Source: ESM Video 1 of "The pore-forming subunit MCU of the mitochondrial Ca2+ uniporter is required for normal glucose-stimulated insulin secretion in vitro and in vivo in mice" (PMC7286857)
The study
The authors delete Mcu, the gene for the pore-forming subunit of the mitochondrial calcium uniporter, selectively in mouse beta cells (Ins1Cre), and test what this does to calcium handling, ATP, insulin secretion and blood glucose control.

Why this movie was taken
It follows cytosolic calcium in whole isolated islets from 8-10-week-old male mice. Left panel: wild-type (WT, floxed Mcu without Cre); right panel: beta cell-specific knockout (KO). Islets are loaded with the dye Cal-520 (shown in grey, brighter when cytosolic calcium rises). Labels give the solution: 3 mmol/l glucose (3G), 17 mmol/l glucose (17G), 17G with 0.1 mmol/l diazoxide (Diaz, opens K-ATP channels), and 20 mmol/l KCl (depolarises cells) with diazoxide. Spinning-disk microscope, x10 objective; the methods give capture at 0.5 Hz. No clock is printed, and playback frames may be duplicated. Scale bar 50 µm.

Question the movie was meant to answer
How does cytosolic calcium behave in islets of each genotype under each solution, and do the genotypes differ?

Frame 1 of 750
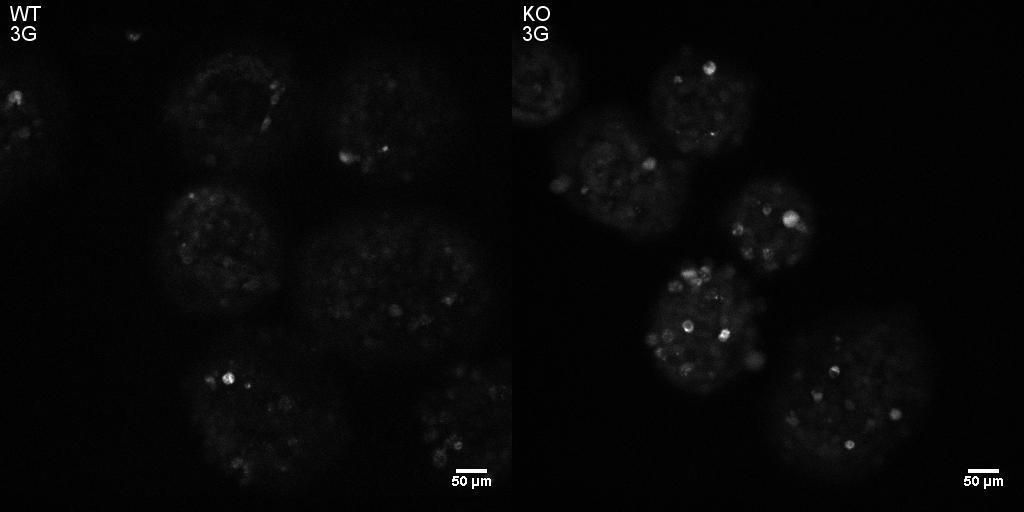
Each rounded body is an isolated mouse islet, a cluster of mostly beta cells with fewer alpha and delta cells. Beta cells normally sense glucose by metabolising it: rising ATP/ADP closes K-ATP channels, the membrane depolarises, and calcium enters through voltage-gated channels to trigger insulin release. Gap junctions let beta cells fire together. Mitochondria take up some of this calcium through MCU, which can stimulate further ATP production and also buffer the cytosol. The KO beta cells lack that route, while their other islet cells should keep it. High glucose will test the whole pathway; diazoxide will then hold K-ATP channels open, and KCl will depolarise the cells directly, testing calcium entry with the metabolic trigger bypassed.

At 3 mmol/l glucose, the islets of both genotypes look at rest: Cal-520 is dim across nearly all cells, as expected if open K-ATP channels keep beta cells hyperpolarised. Scattered single cells are bright, many near islet edges and more obvious in KO. They may be alpha cells, which are active at low glucose, or damaged or heavily dye-loaded cells; one frame cannot separate these. Because Cal-520 intensity also depends on loading and focal depth, this difference does not show higher resting calcium in KO.

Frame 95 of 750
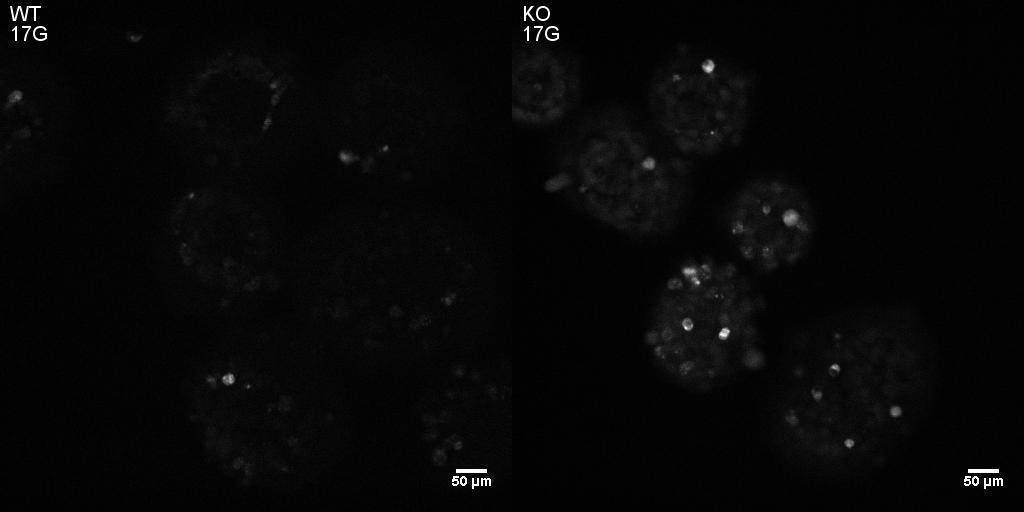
Beta cells of both genotypes have been given 17 mmol/l glucose but have not yet opened calcium entry: no islet shows a Cal-520 rise or a wave. This lag is expected, because the sugar must reach the cells, be phosphorylated by glucokinase and raise ATP/ADP enough to close K-ATP channels before the membrane reaches threshold.

WT beta cells were probably still settling when the movie began. The whole WT recording flickers, bright cells included, but judged against those bright cells the beta cell mass also dims, by about 13-37% depending on the islet. Nearly all of this happens in 3 mmol/l glucose, between about frames 20 and 60, and the level is then flat after the switch. Calcium entry left over from culture or handling may be closing down as low glucose reopens K-ATP channels; a small focus shift could contribute. In other work, beta cells often lower cytosolic calcium just before the first rise, as new ATP fuels SERCA pumping into the ER, but no such glucose-triggered dip is visible yet. Most KO islets hold steady, and two fall by 10% or less, so the recordings do not start from equally settled baselines. This is not yet a genotype difference.

The scattered bright KO cells stay bright after the switch, which favours damaged or heavily loaded cells over glucose-suppressed alpha cells, though it is still early.

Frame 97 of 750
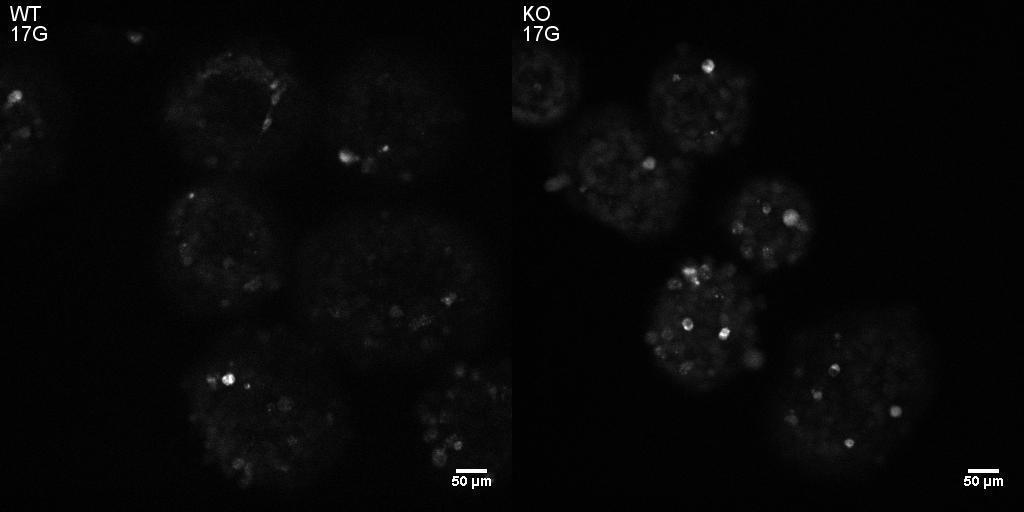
Beta cells of both genotypes are probably still in the lag before glucose-driven calcium entry. WT Cal-520 signal rises by more than half within two frames, but it rises together in every WT islet, in the persistently bright cells and in the small body lying outside the islets, and the beta cells gain nothing relative to the bright cells. Gap junctions couple beta cells within an islet, not between islets, so separate islets should not start firing in step. There is also no leading region or wave. A shared change in illumination or detection in the WT recording therefore explains this better than calcium entry.

The persistently bright cells can thus serve as a reference in this recording: a real WT calcium change should shift the beta cells relative to them.

KO islets hold steady, with the same scattered bright cells. The genotypes cannot yet be separated; a response spreading within individual islets would be convincing.

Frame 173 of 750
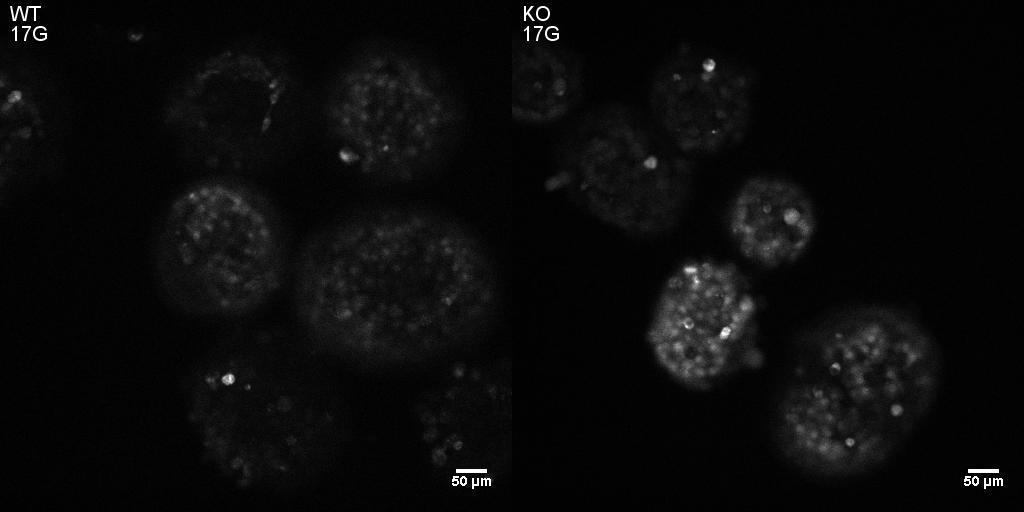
Beta cells in several islets of both genotypes have now crossed threshold and opened calcium entry. After a long lag, Cal-520 rises through the beta cell mass of three WT islets and three KO islets, while their neighbours stay dim. The persistently bright cells barely change, so unlike the earlier WT flicker this is real calcium, probably entering through voltage-gated channels after K-ATP closure.

The large KO islet starts first, on one side, and its opposite side joins later with a dim band between them. This fits an early-responding region recruiting coupled cells, though the sampling is too coarse to trace a wave. The other responders follow close together, each presumably reaching threshold independently.

MCU is therefore not required for glucose to trigger calcium entry. KO islets look brighter, but loading differs, so amplitude cannot be compared.

The non-responding KO islets dim slightly while their bright cells hold steady, which makes a SERCA-driven dip plausible there.

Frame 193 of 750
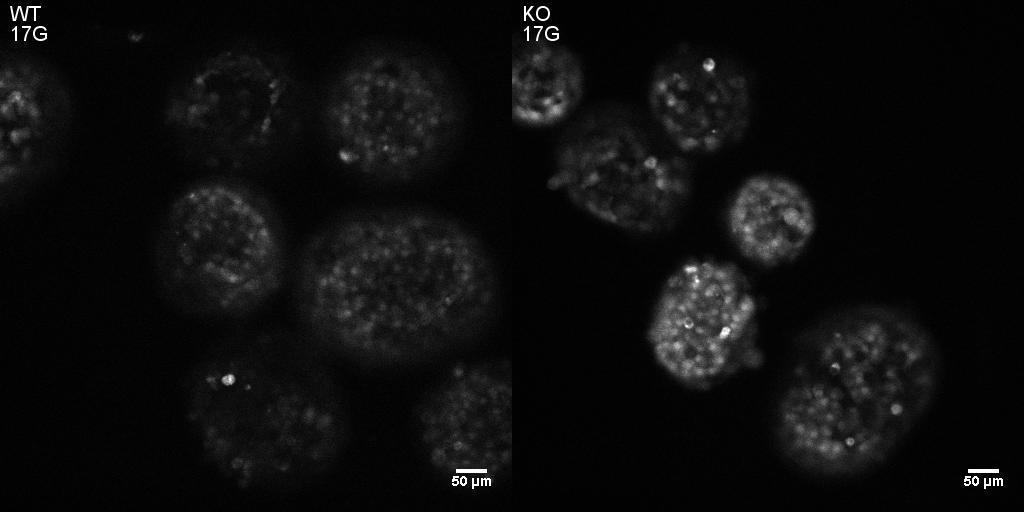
Beta cells in the remaining islets of both genotypes now reach threshold, so every islet in view has begun its glucose response. In KO, the three dim islets rise late and close together: the edge islet and its upper neighbour lead, then the third lights up in separate patches at its margins before more interior cells join. This suggests that the most excitable or first-exposed cells fire first and then recruit others, probably through gap junctions. The near-coincidence between uncoupled islets may reflect similar glucose arrival.

In WT, the two cut-off edge islets respond earlier in the interval, while the upper-left and lower islets show only patches of active cells by the end. A brief dimming shared by all WT islets is the recording flicker again, not calcium removal.

The early KO responders stay high without returning to baseline, as in a first-phase plateau sustained by continued calcium entry. Losing MCU therefore neither prevents recruitment nor obviously delays it; islet-to-islet spread is large in both genotypes.

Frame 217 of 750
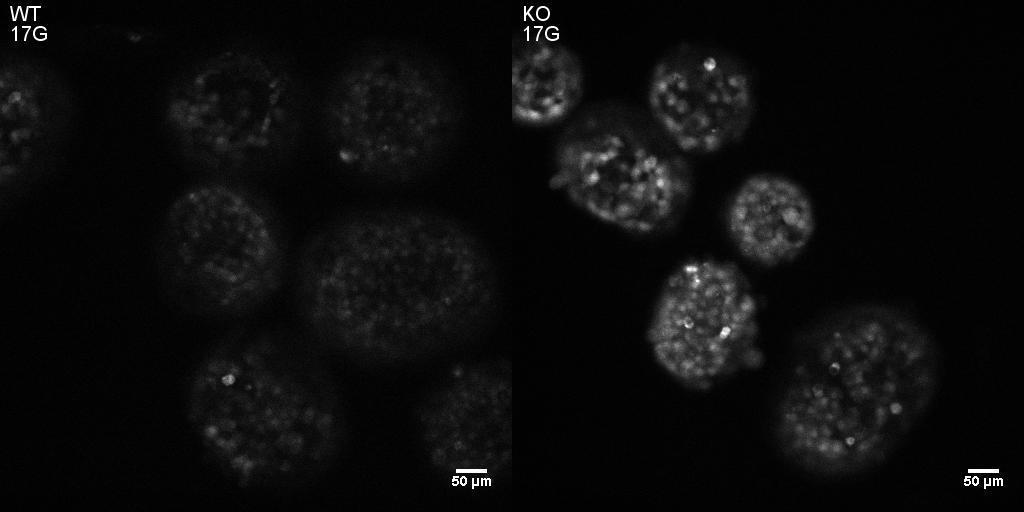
Beta cells in the late-starting islets complete recruitment, while early responders begin to settle from their first calcium peak. In the third KO islet, the patches at its margins fill in quickly: cells on both sides and deeper inside brighten, about half of the rise coming in the first third of the interval, and the islet then holds a plateau. The KO islet above it climbs over the same period and levels off at about the same time. This pattern fits coupled beta cells being pulled past threshold, although dim gaps remain where cells may be out of focus, poorly loaded or not beta cells.

The large KO islet, which fired first, and the one below the central islet now lose about a sixth of their signal above background. Their calcium is probably falling from its peak. Channel inactivation, partial repolarisation and pumping by SERCA and the plasma membrane could all contribute, and none needs MCU.

In WT, the lower and upper-left islets brighten well beyond the shared flicker, so their late rise is real. Judged against the bright cells, the upper-right and large central WT islets, which fired early, also come down by about a tenth. Early settling from the first peak is therefore seen in both genotypes, although the islets peaked at different times, so decay rates are not directly comparable.

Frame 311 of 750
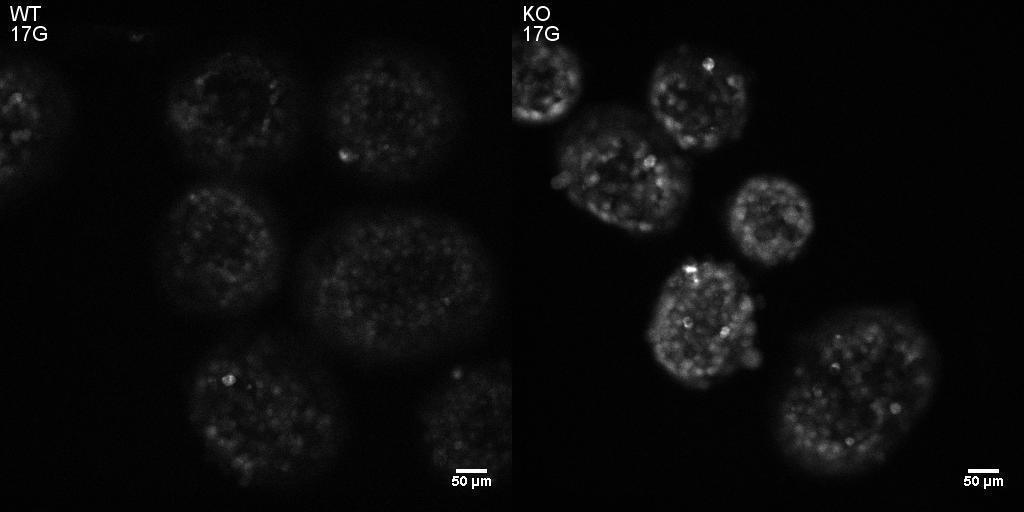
Beta cells of both genotypes have moved from the first calcium peak into the sustained phase of the glucose response, in which continuing entry through voltage-gated channels is roughly matched by pumping into the ER and out of the cell. In KO, the third islet settles gradually from its late peak, while the small central islet and the one below it stay high. Losing MCU therefore does not stop these cells from maintaining a raised calcium level in 17 mmol/l glucose.

The upper KO islet behaves differently: late in the interval most of its cells dim together by about a third, then largely recover, while its persistently bright cell and the neighbouring islets hold steady. A dip confined to one islet is probably coupled beta cells repolarising briefly between bursts, the start of slow oscillations, though one dip does not establish a rhythm.

In WT, patches in the lower islet fade relative to its bright cell, suggesting similar settling. Relative to their bright cells the WT islets otherwise hold a smooth plateau, so none makes a dip as deep as that in the upper KO islet. Smaller or faster oscillations could still be hidden by the flicker, and one dipping islet is too few for a genotype difference.

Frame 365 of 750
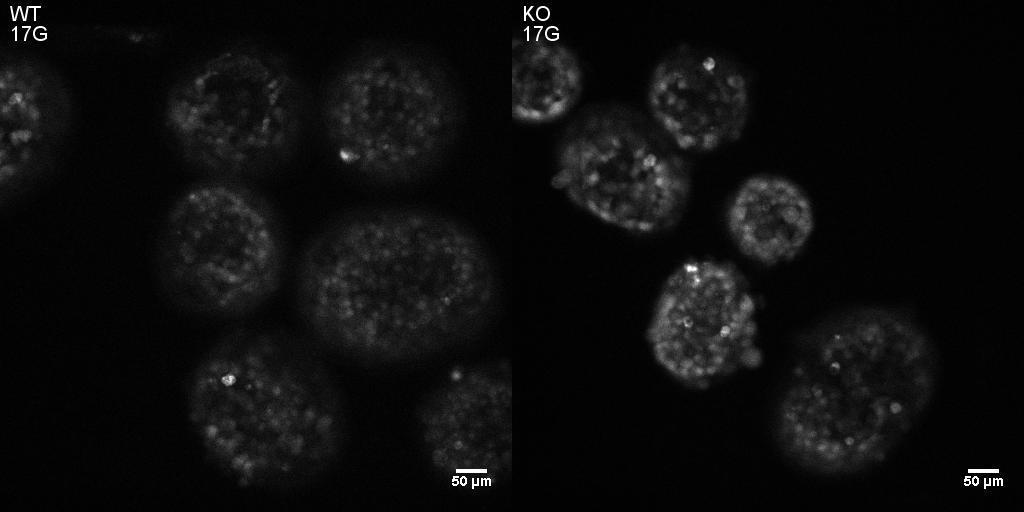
Beta cells of both genotypes remain in the sustained phase of the glucose response, and no islet visibly returns to its 3 mmol/l glucose level. In KO, the small central islet and the one below it keep a nearly steady Cal-520 signal, so calcium entry and removal still appear balanced there without MCU.

The large KO islet keeps settling, but unevenly. Its upper half fades in the later part of the interval, while many cells in its lower half stay brighter and its persistently bright cells barely change. The upper cells are probably repolarising or admitting less calcium, which would suggest that coupling no longer holds the whole islet at one level; a slight tilt or focus change could contribute. The upper KO islet shows no clear second dip, so slow oscillation remains unproven.

WT Cal-520 rises abruptly at the end, but in all islets and their bright cells together. This is again the shared recording flicker, not a new wave of calcium entry.

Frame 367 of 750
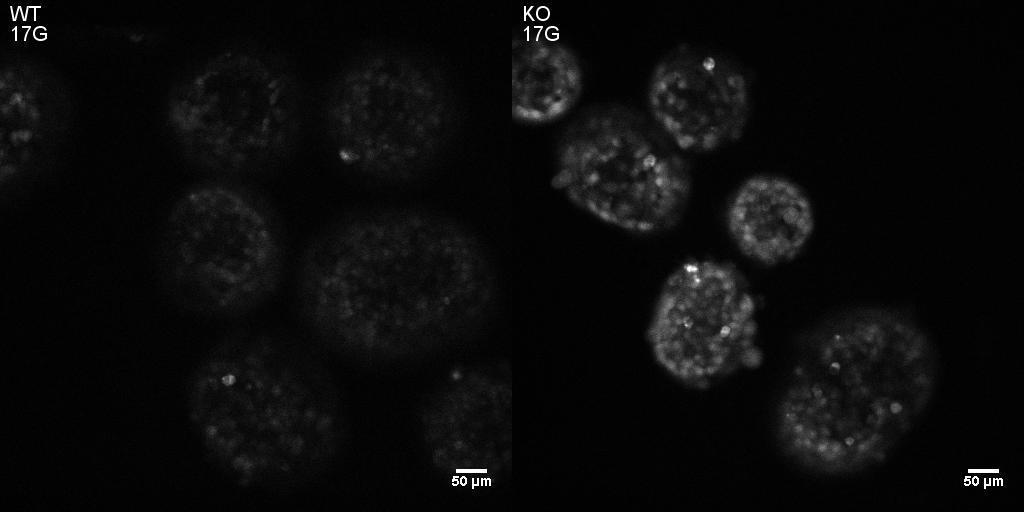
Beta cells of both genotypes probably continue their sustained glucose response, with no convincing change in calcium entry or removal. WT Cal-520 signal drops within two frames, but it drops in every islet at once, including the persistently bright cell in the lower islet that barely responded to glucose. Closing calcium channels and pumping the cytosol down would not be expected to strike separate, uncoupled islets and a non-responding cell together, so this is the shared recording flicker reversing the jump just before it. A small real fall could be hidden beneath it.

KO islets hold steady: the small central islet and the one below it stay high, and the large islet keeps its dimmer upper half, so that uneven settling is at least not a momentary flicker.

The solution is still 17 mmol/l glucose without diazoxide. When K-ATP channels are opened, a real calcium fall in WT should dim the beta cells relative to the bright cells, not along with them.

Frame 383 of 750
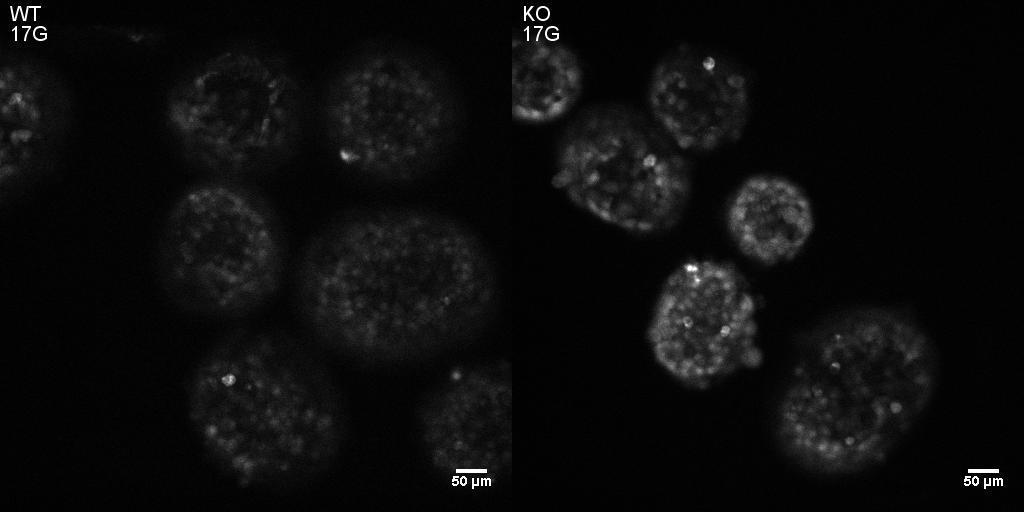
Beta cells in the upper KO islet are probably repolarising together again, letting cytosolic calcium fall for a second time during the glucose plateau. Cal-520 dims across most of this islet toward the end of the interval, while its persistently bright cell, the adjacent third islet and the small central islet change little. Illumination or detection drift should affect them all, so reduced calcium entry, with continued pumping into the ER and out of the cell, explains the fall better. This repeat of the earlier dip strengthens the case for slow, islet-wide oscillations without beta cell MCU, though recovery has not yet been seen and two dips do not establish a period. The other KO islets largely sustain their response.

WT islets brighten at the end, but together and along with their bright cells, so this is again the shared recording flicker. Relative to the bright cells WT beta cells stay level, so no WT islet shows a matching dip here. One oscillating KO islet is still too little to link the rhythm to genotype.

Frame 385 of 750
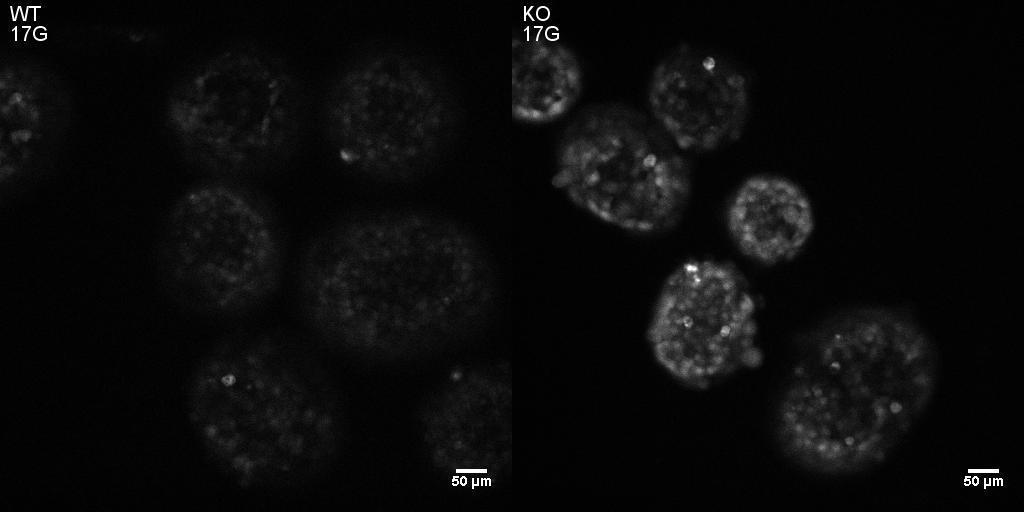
Beta cells of both genotypes show no convincing change in calcium handling over these two frames. Every WT islet loses Cal-520 signal within a single frame, and the persistently bright cells in the lower islet and at the edge of the upper-right one dim with them. Separate islets share no gap junctions and would not repolarise in the same instant, so this is the recording flicker undoing the brightening just before it. The WT beta cells are probably still in their glucose plateau, though a small real fall could be hidden.

In KO, the upper islet stays low while its bright cell and the neighbouring islets hold steady. Its second dip is therefore not a one-frame fluctuation, which fits coupled beta cells resting in a repolarised phase with less calcium entry. Recovery has not started, so a slow oscillation remains probable rather than shown, and a lasting decline is still possible.

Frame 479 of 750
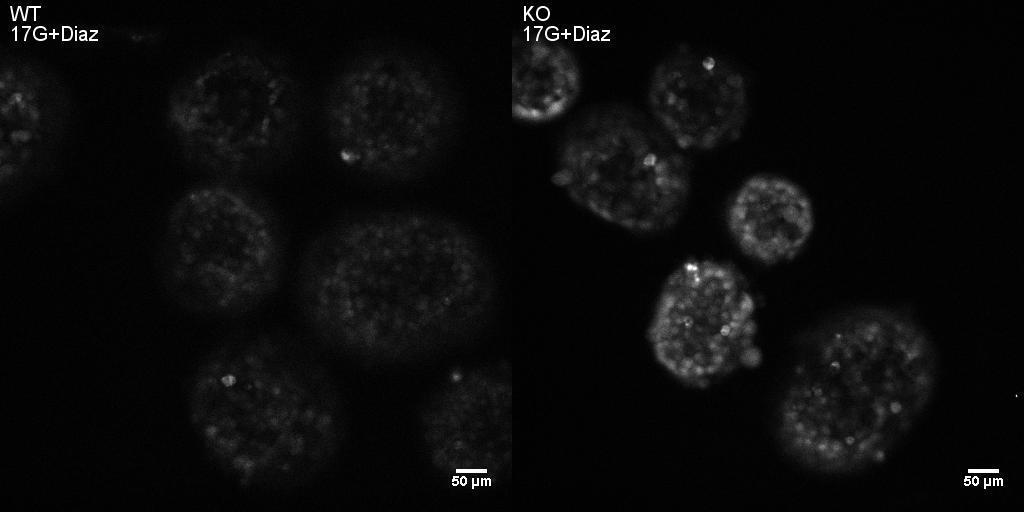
Beta cells in the upper KO islet now complete a slow calcium oscillation. After the second dip deepens, Cal-520 rebounds across the islet by about frame 420, then fades again, while its persistently bright cell holds steady. Recovery rules out the lasting decline I left open: these coupled cells probably depolarised again, reopened calcium channels and then repolarised, so beta cell MCU is not required for this rhythm.

The edge KO islet makes a similar excursion. Its signal above background roughly halves between about frames 445 and 461, starting before the diazoxide label, and is fully back by about 475. At least two uncoupled KO islets therefore dip on their own schedules. The upper half of the large islet also regains part of the signal it had lost, so its uneven settling was not permanent.

Diazoxide should open K-ATP channels and close off calcium entry despite high glucose. The third KO islet dims after the label while its bright cell stays bright, but its neighbour has just recovered in the same labelled solution, and the small central islet and the one below it remain high. A falling phase of its own rhythm is therefore at least as likely as an early drug effect, and diazoxide may still be arriving.

WT beta cells do not dim relative to their bright cells, so no WT diazoxide effect is visible yet.

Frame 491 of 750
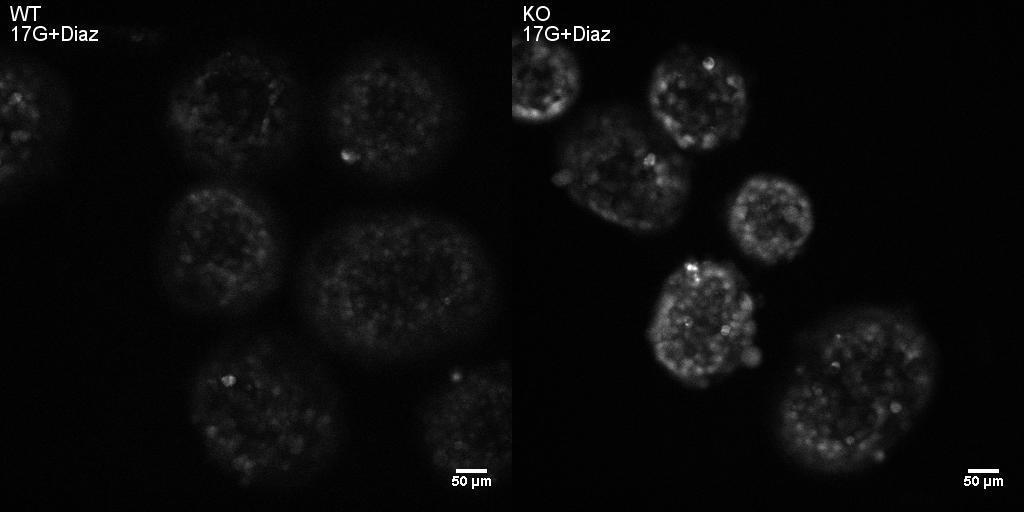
Beta cells in the upper KO islet are depolarising again, starting another slow oscillation although the solution now contains diazoxide. Cal-520 climbs first in cells along the lower margin, then in more cells around the rim, mostly within a few frames, and levels off by the end. The islet's persistently bright cell and the neighbouring islets do not rise with it at first, so this is probably renewed entry through voltage-gated channels, shared through gap junctions. Open K-ATP channels should prevent such firing, so diazoxide has probably not yet reached an effective level in this islet.

The adjacent third KO islet moves the opposite way for most of the interval, its beta cells fading by about another fifth while its bright cell holds. In the last frames it turns upward, first in cells beside its bright cell and along its lower margin. A turn so soon fits the end of a repolarised phase of its own rhythm better than a drug taking hold. The other KO islets largely sustain their calcium.

WT islets show only the shared flicker, so no diazoxide effect is visible there yet.

